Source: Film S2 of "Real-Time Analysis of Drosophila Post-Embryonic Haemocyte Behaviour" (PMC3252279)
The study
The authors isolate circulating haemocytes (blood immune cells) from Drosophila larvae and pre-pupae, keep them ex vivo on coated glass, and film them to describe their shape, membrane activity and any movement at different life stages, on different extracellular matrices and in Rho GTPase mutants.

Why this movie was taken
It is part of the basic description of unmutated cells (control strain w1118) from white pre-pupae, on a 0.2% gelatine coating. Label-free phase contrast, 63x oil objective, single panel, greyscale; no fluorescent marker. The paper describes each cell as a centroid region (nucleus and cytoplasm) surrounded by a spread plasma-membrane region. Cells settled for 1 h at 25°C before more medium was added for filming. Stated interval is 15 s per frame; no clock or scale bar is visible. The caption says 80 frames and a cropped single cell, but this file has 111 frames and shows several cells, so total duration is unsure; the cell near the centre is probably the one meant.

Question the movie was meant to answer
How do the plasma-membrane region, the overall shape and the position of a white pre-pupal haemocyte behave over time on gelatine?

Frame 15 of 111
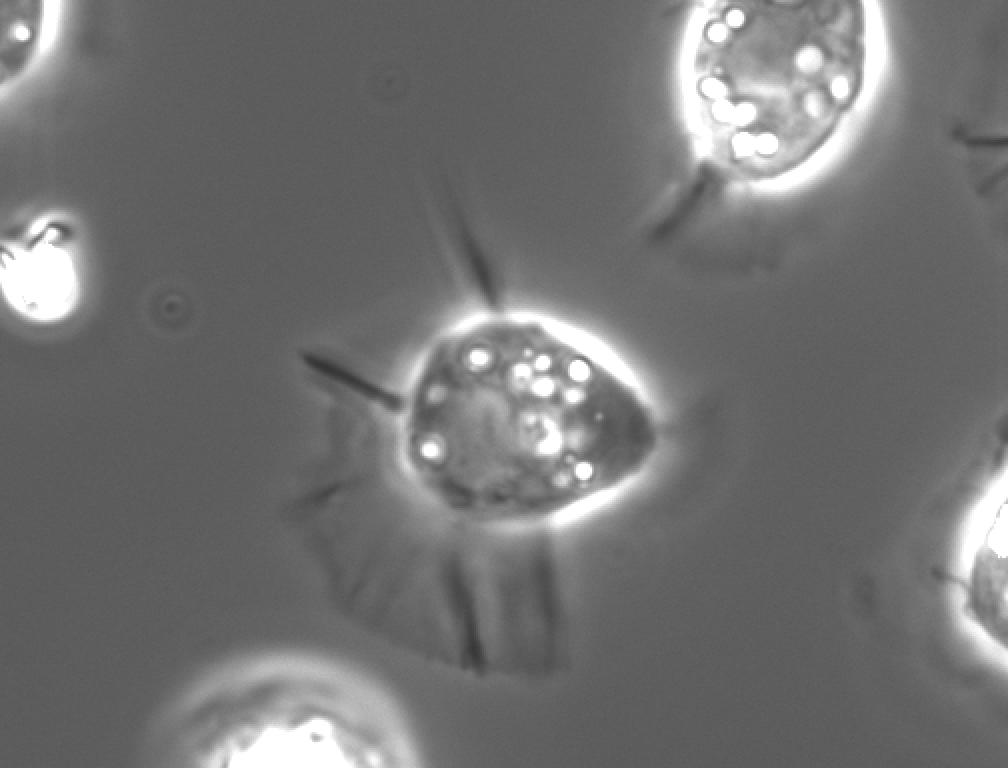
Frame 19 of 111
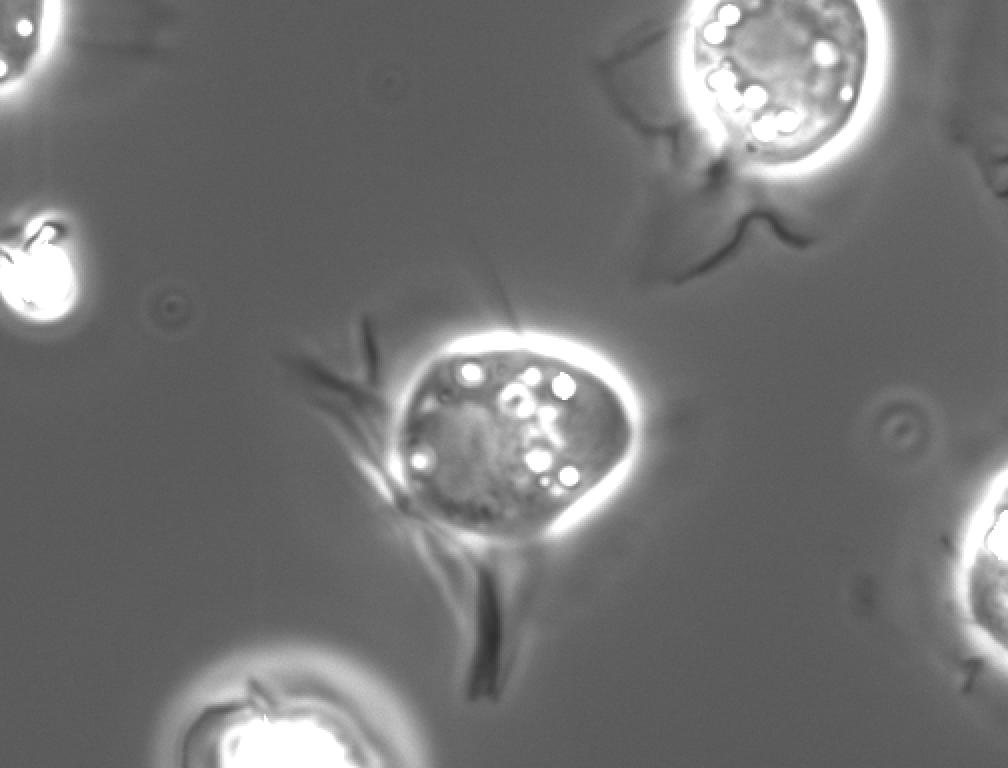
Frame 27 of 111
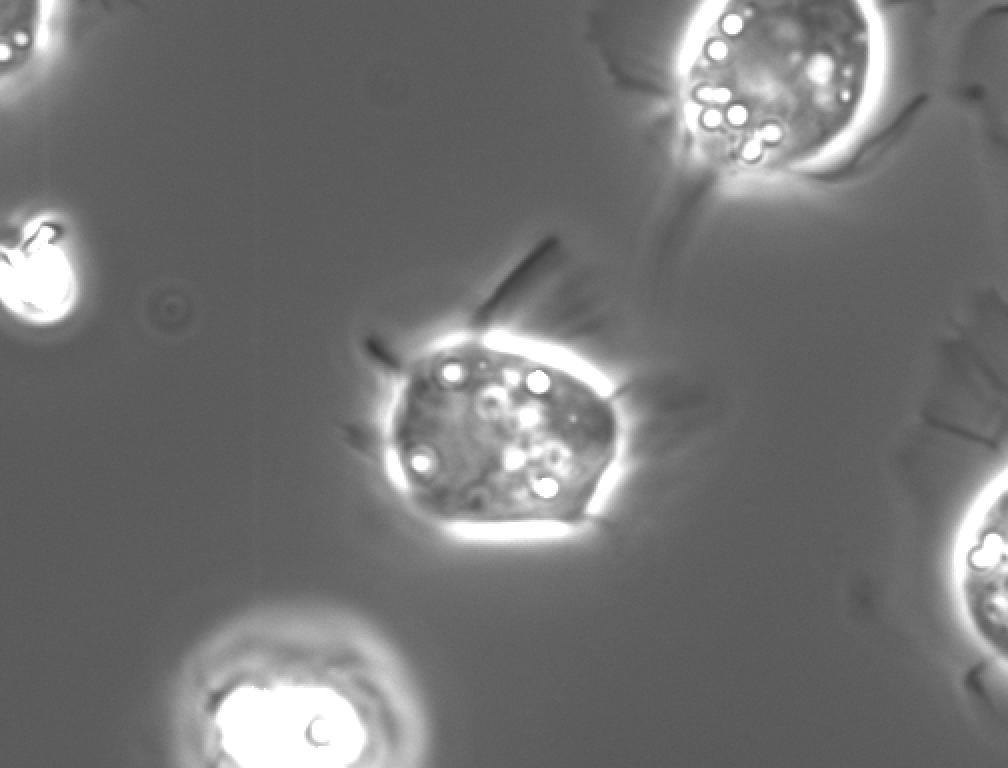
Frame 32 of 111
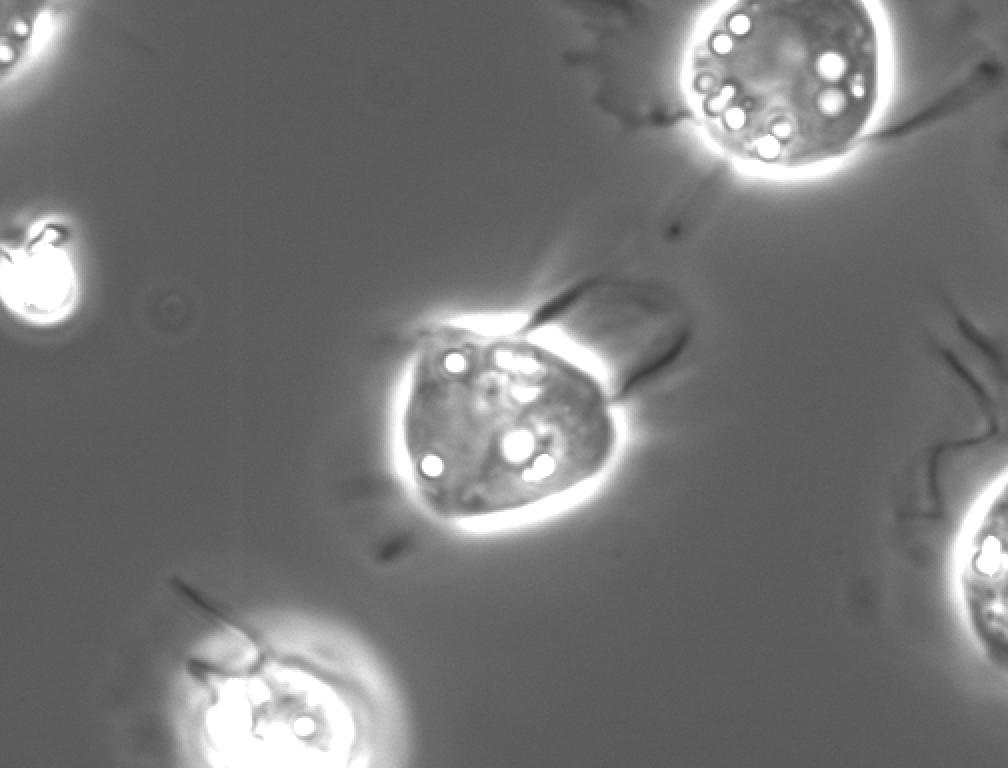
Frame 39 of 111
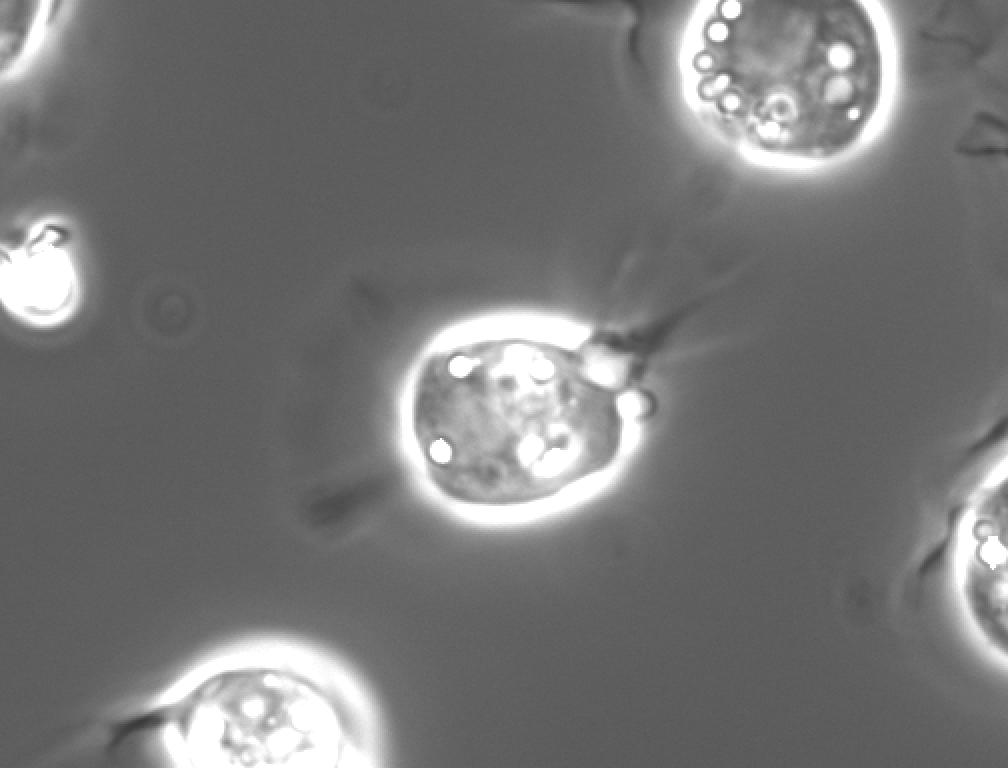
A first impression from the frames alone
Protrusions slide round both flanks in opposite senses and converge on the opposite pole. Seen: after the first fan collapses, the side spike and its root travel one way round the body to the flank facing the upper neighbour (frames 16, 19, 23, 27, 32). The lower rod swings round the other flank toward the former rear and shrinks to a stub (19, 23, 26). Both motions run from old front to old rear, so rigid rotation of the cell cannot explain them, and the inclusions keep their layout. In frames 98-111 the blurred veil and the sharper fan again sweep in opposite senses, ending together on the side toward the lower haemocyte. In frames 41-45 a thin spike also slides rearward. Inference: a cortical or membrane flow from old front to old rear may carry protrusions as passive cargo, gathering membrane at a new pole. Alternatives are successive new spikes that look like one moving spike, or, for the late loose veil, medium flow.

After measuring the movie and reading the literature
Spikes slide around both sides of blood cells
In a fly blood cell crawling on gelatine, one spike slid about 100 degrees around one side of the body while another slid about 40 degrees around the other side and vanished, with the cell's contents hardly turning; similar two-sided sliding was seen in two other normal cells, but its cause was not tested.

The proposed cause was not tested, and one check went against it. These phase-contrast films carry no actin, myosin or membrane marker, and no beads or inhibitor, so a flow of cortex or membrane cannot be shown. What can be tested is whether single protrusions move, in which sense, and relative to what.

When the lower-left fan folds up, a curved spike on the upper-left flank can be followed frame by frame to the upper right. It moves clockwise from 135° to 31° between frames 21 and 39, about 5.8° per frame. On the other flank a rod root moves 41° the opposite way over frames 20-26, then vanishes short of the pole. So opposite sliding is confirmed, but the two tracked protrusions do not meet (0 of 1). The upper spike bunches instead with a spike born locally near 20°. The interior turned 10° or less, against the upper spike, and debris hardly moved. Before frame 20 the upper spike's identity is uncertain.

Is it front to rear? In the central cell only one of four periods fits cleanly (frames 16-39). In frames 61-76 spikes slide on both flanks towards the active fan, frames 77-91 are mixed, and in frames 97-111 protrusions close on the side of the sharper fan. That last episode also follows an abrupt jump at 96/97, is out of focus, and is shared in direction by the neighbour, so medium flow or a common cue is possible.

Two-sided sliding appears in 3 of 3 wild-type cells looked at closely: this one, its neighbour (late, by eye) and the cell of Film S1, where folds on both flanks move towards the top while the interior stays within ±8°. Of five other films, one repeats it, Rac1 is unclear, Rac2 does not show it, and two were not tested. One mutant cell says nothing about Rac2.

Carriage by the actin cortex is the best guess (about 50%). Collapse of the folding fan is the main rival (about 30%), and it fits the variable direction better; the spike's steady motion long after the collapse fits it worse.

The source paper mentions membrane redistribution, shows this cell in Fig 3 and measures radial flow in Fig 1C, but does not plot sliding around the body in what I read. The nearest opened paper describes rearward lateral filopodia on both sides of migrating cells; fly haemocytes have matching actin flow. What remains is a clear new example, about 100° of travel around a non-turning body, of a known kind.

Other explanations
1. Collapse of the fan: edges of a folding lamella sweep away from the collapse, or hang on by their attached tips while the rest retracts, without steady cortical flow (about 0.3). For: f16-20 and S1 f5-13, f17-25 show folding fronts travelling along the edge; it explains why direction is not always rearward. Against: the upper spike keeps a steady rate for 18 frames after the fan has gone.
2. Lateral protrusion waves or re-polarisation (about 0.1). For: the fan itself moves round the cell in f57-79. Against: one curved object moves bodily.
3. Successive new spikes mistaken for one (about 0.05 for the main track). Against: gap-free streak. It remains possible for f17-20 and holds for the 15-25° spike.
4. Medium flow (about 0.05 for f16-35; about 0.2 for the late veil). Against, early: opposite motion on two flanks, and neighbours do not share a direction in f18-40 (by eye). For, late: free out-of-focus protrusions, and the neighbour gathers downward too after the 96/97 break. Floaters were not tracked.
5. Body rotation or stage drift: excluded for f21-39.

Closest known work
Nearest opened: PMC2910478 (passages). Lateral filopodia move along the lamellipodium or towards the cell body, form on both sides, merge and move rearward into actin arcs; one-sided flow goes with turning; myosin II appears not to be needed for the lateral movement. Same: lateral rearward motion on both sides. Left as new: a free spike carried about 100° around the body of a fly haemocyte, with the interior shown not to turn.
PMC11802916 (passages): embryonic fly haemocytes have front-to-rear lamellar actin flow passing into a cortical network around the cell body. Same cell kind; differs: in vivo, fluorescent, no spikes tracked in the passages read.
Not opened, abstract openings only: PMC7296148 (lateral filopodia drift and backward actin flow); PMC12849310 (detached Dictyostelium: cortical flow while membrane components and surface particles stay still), a warning against reading membrane flow here; PMC4398973 (haemocyte actin flow reorganises on collision).

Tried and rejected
The first angle plot used a halo-plus-fan mask whose area ran from about 19,000 to 56,000 px, so its f1-15 part is unreliable; f10-46 was repeated about a registered body centre. The f61-91 angles rest on the first plot only. Bright-inclusion detection found almost nothing because its threshold was too high; replaced by interior texture registration with a synthetic control. Automatic ridge following lost the upper spike at the inner radius (it reported 142° to 109°, having switched features) and, going back before f20 at the outer radius, jumped to an older top spike; neither is used. At the outer radius the lower rod also lost its track after f21 (273° then back to 263°), so its motion rests on the inner radius. S5 plot too tangled to score. No micrometre speeds, because pixel size is not established. The tool budget is used up, so floaters and the neighbour cell were not tracked.

